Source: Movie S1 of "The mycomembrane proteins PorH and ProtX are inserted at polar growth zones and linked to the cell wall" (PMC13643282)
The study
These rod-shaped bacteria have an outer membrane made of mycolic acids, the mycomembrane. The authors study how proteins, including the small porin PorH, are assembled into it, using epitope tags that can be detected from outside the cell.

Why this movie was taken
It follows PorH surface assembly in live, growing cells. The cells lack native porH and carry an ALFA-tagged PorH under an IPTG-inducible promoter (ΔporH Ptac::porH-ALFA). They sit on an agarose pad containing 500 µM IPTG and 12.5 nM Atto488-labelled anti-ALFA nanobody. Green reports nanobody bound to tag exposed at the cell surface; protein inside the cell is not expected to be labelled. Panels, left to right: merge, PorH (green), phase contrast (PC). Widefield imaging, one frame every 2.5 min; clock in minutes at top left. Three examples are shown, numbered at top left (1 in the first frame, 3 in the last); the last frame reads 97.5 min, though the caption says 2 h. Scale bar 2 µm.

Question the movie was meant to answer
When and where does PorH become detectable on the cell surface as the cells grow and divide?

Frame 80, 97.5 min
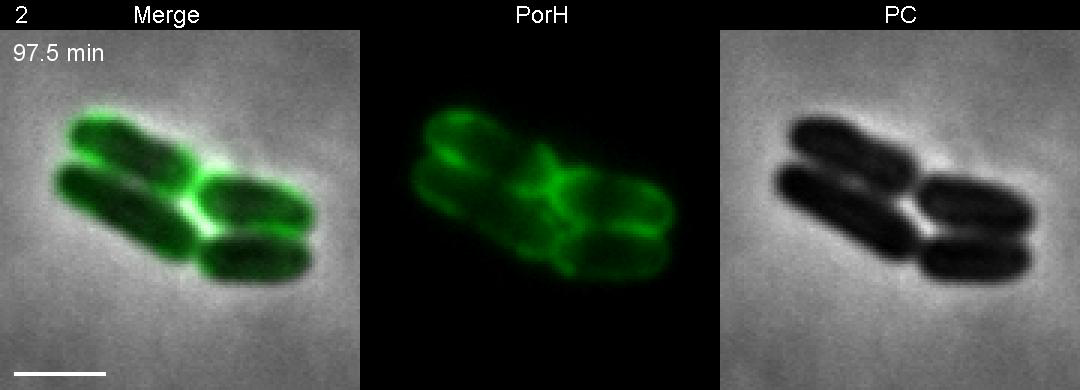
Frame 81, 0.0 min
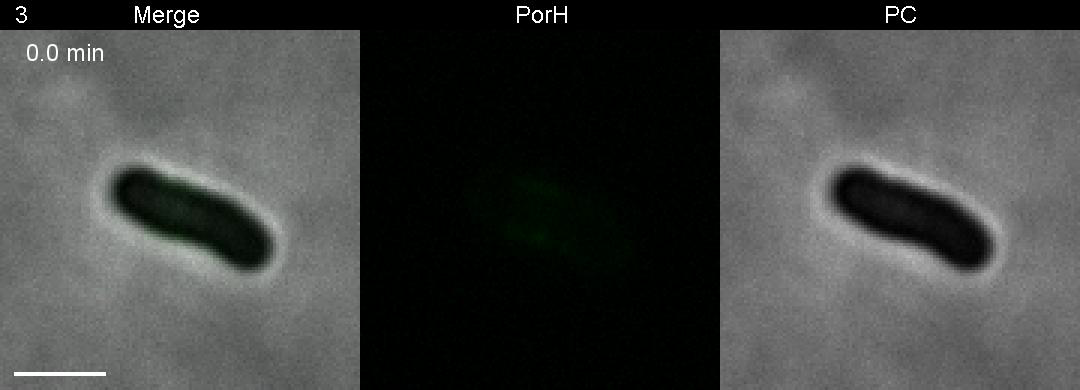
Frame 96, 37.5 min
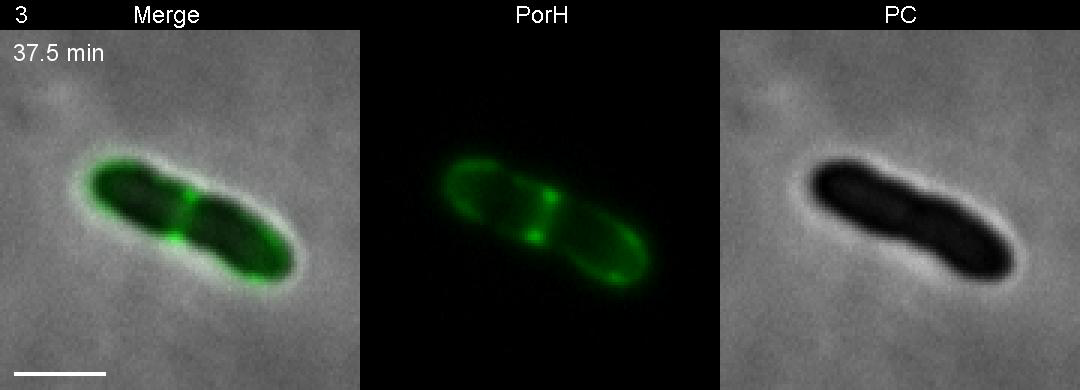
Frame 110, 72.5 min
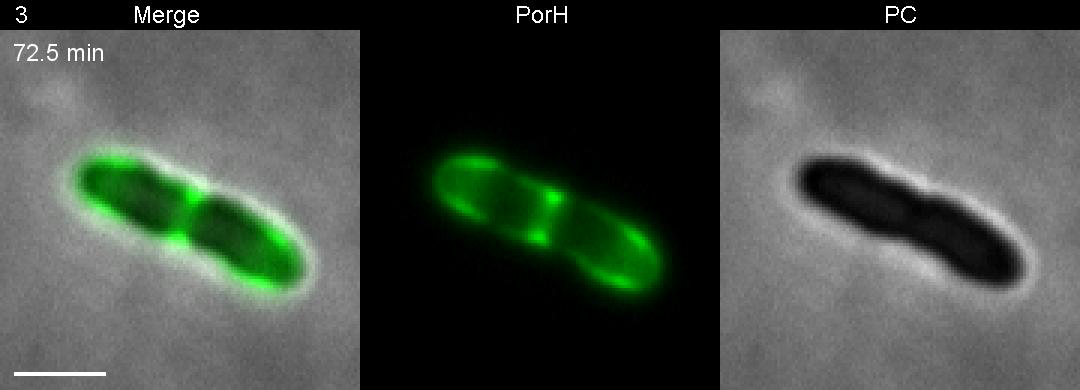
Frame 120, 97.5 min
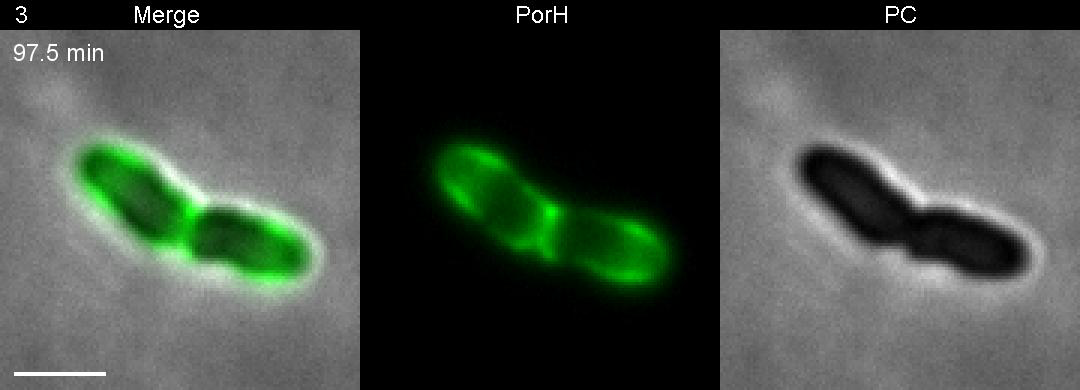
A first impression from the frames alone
Surface PorH becomes nanobody-accessible at the division site about an hour before V-snapping. Seen: from about 15-20 min PorH marks both septal edges with a dimmer line between them. Phase contrast shows one continuous rod until it kinks at 77.5-80 min. Known: V-snapping is thought to follow rupture of an outer wall layer that still joins the finished halves, so tag inside the septum should stay shielded until then. Inference: either PorH enters envelope at the groove, or the septal mycomembrane is built and open to a nanobody-sized probe long before mechanical separation. That would make the septum an early PorH assembly site rather than one unmasked by snapping. With no neighbour, blocked access or borrowed envelope signal cannot explain it. A surface ring seen side-on remains a strong alternative.

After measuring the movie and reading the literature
Porin ring at division groove precedes cell snapping
In one lone bacterium, an outer-membrane porin became reachable by an outside probe in a narrow ring at the division groove about an hour before the two daughters visibly snapped apart, although other cells followed in the movies do not clearly show this.

The result rests on one clear cell of five dividing PorH cells in Movie S1. The tests that would settle it (3D imaging, a wall or mycomembrane label, fast imaging of rupture) cannot be run on these data.

C. glutamicum builds a septum inside a continuous outer wall, then the daughters part abruptly by V-snapping. The source paper holds that surface porin appears at the division site only after the snap. In example 3, a rod with no neighbour, that order is not kept.

Seen: a faint broad mid-cell band gives way at 15-17.5 min to a sharp band, one edge first, which narrows to about 0.5 um and brightens for an hour. The kink comes at 77.5-80 min. The septum at first gains signal faster than the poles, so induction alone does not explain it, though induction sets the earliest visible time. The first reader missed that phase contrast changes too: relative width at the septum falls from 0.96 to 0.89 between 12.5 and 20 min, then barely moves until 75 min.

How deep is the label? The centre is about half as bright as the edges, whereas a filled disc would give about 1.0 in a simple model. But an annulus up to about 150 nm deep fits as well as a thin ring, so an outer-septum signal is supported and a strict surface rim is not proven. At the kink the band widens and the centre fills, though bending makes that less certain.

Untested: the cause. The likeliest reading is opening of the rim, with porin inserted or exposed there, then a delayed snap. Full separation at 15-20 min with a late rotation is the main rival.

Counts against a rule: the example 1 middle cell jumps from 15.7 to 41.3 only in its snap frame, and a lone ProtX rod in Movie S2 shows no rise before its snap (mid/flank 1.06-1.27, then 1.84). The example 1 bottom cell has a weak line from 67.5 min and no snap by 97.5; two cells cannot be scored.

The paper reports raised mid-cell PorH in septating cells but no septal band before snapping. Fig. S4 was opened: S4C cannot order label and snap, and S4D untagged cells show only faint signal. Main figures were not available. Peripheral-ring perforations before separation are known; the S-layer is absent from the division plane; the 2019 septal paper could not be opened. This is a modest exception within the authors' own movie, worth timing in many cells.

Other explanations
1) The daughters separated fully at 15-20 min and stayed aligned; the kink is a late rotation. About 0.25. For: notch at 15-20 min; straight separation is known in M. smegmatis (PMC4999543); the upper cell of example 2 parts with little bend. Against: a face-filling signal would be expected, and the band widens only at 77.5-80 min.
2) Septal mycomembrane built and reached deep within the septum before any opening (the reader's stronger inference). About 0.12. For: annulus to about 150 nm not excluded. Against: filled disc disfavoured; a notch accompanies onset.
3) Old mid-cell PorH from leaky expression. About 0.04; explains the t=0 band only (peak 12 against 174 later, FWHM 1 um against 0.5 um).
4) Display, focus or non-specific binding. About 0.04. Fig. S4D untagged +IPTG cells show only faint signal, with a few dim foci in a noisy panel, and no septal ring is evident in that one field.

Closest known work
Nearest opened: PMC13643282 (source). Same assay; raised mid-cell PorH in septating cells, but stated absent at the septum before V-snapping. What is left as new: a narrow, long-lived ring about 60 min before the kink, clear in 1 of 5 cells.
PMC4999543 (opened): C. glutamicum snaps in about 10 ms; peripheral-ring perforations seen by SEM before separation in snapping species; straight separation in M. smegmatis. Same mechanical idea, no porin or surface probe.
PMC12337289 (opened): the PS2 S-layer is absent from division plane and new poles during and shortly after the snap; opposite behaviour for another surface protein.
Zhou 2019, Nat Chem Biol (septal envelope assembly before V-snapping): not opened; it may already cover septal mycomembrane timing. PMC12632848, the preprint: listed, not opened.

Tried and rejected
Rejected: filled-disc label; induction alone, since the septum first outpaces poles and flanks; early saturation or repeated frames; left-over t=0 band as the ring. Not met: a general rule, since the example 1 middle cell lights up in its snap frame and the S2 rod shows no pre-snap rise. Not rejected: annulus to about 150 nm; full separation without a kink.

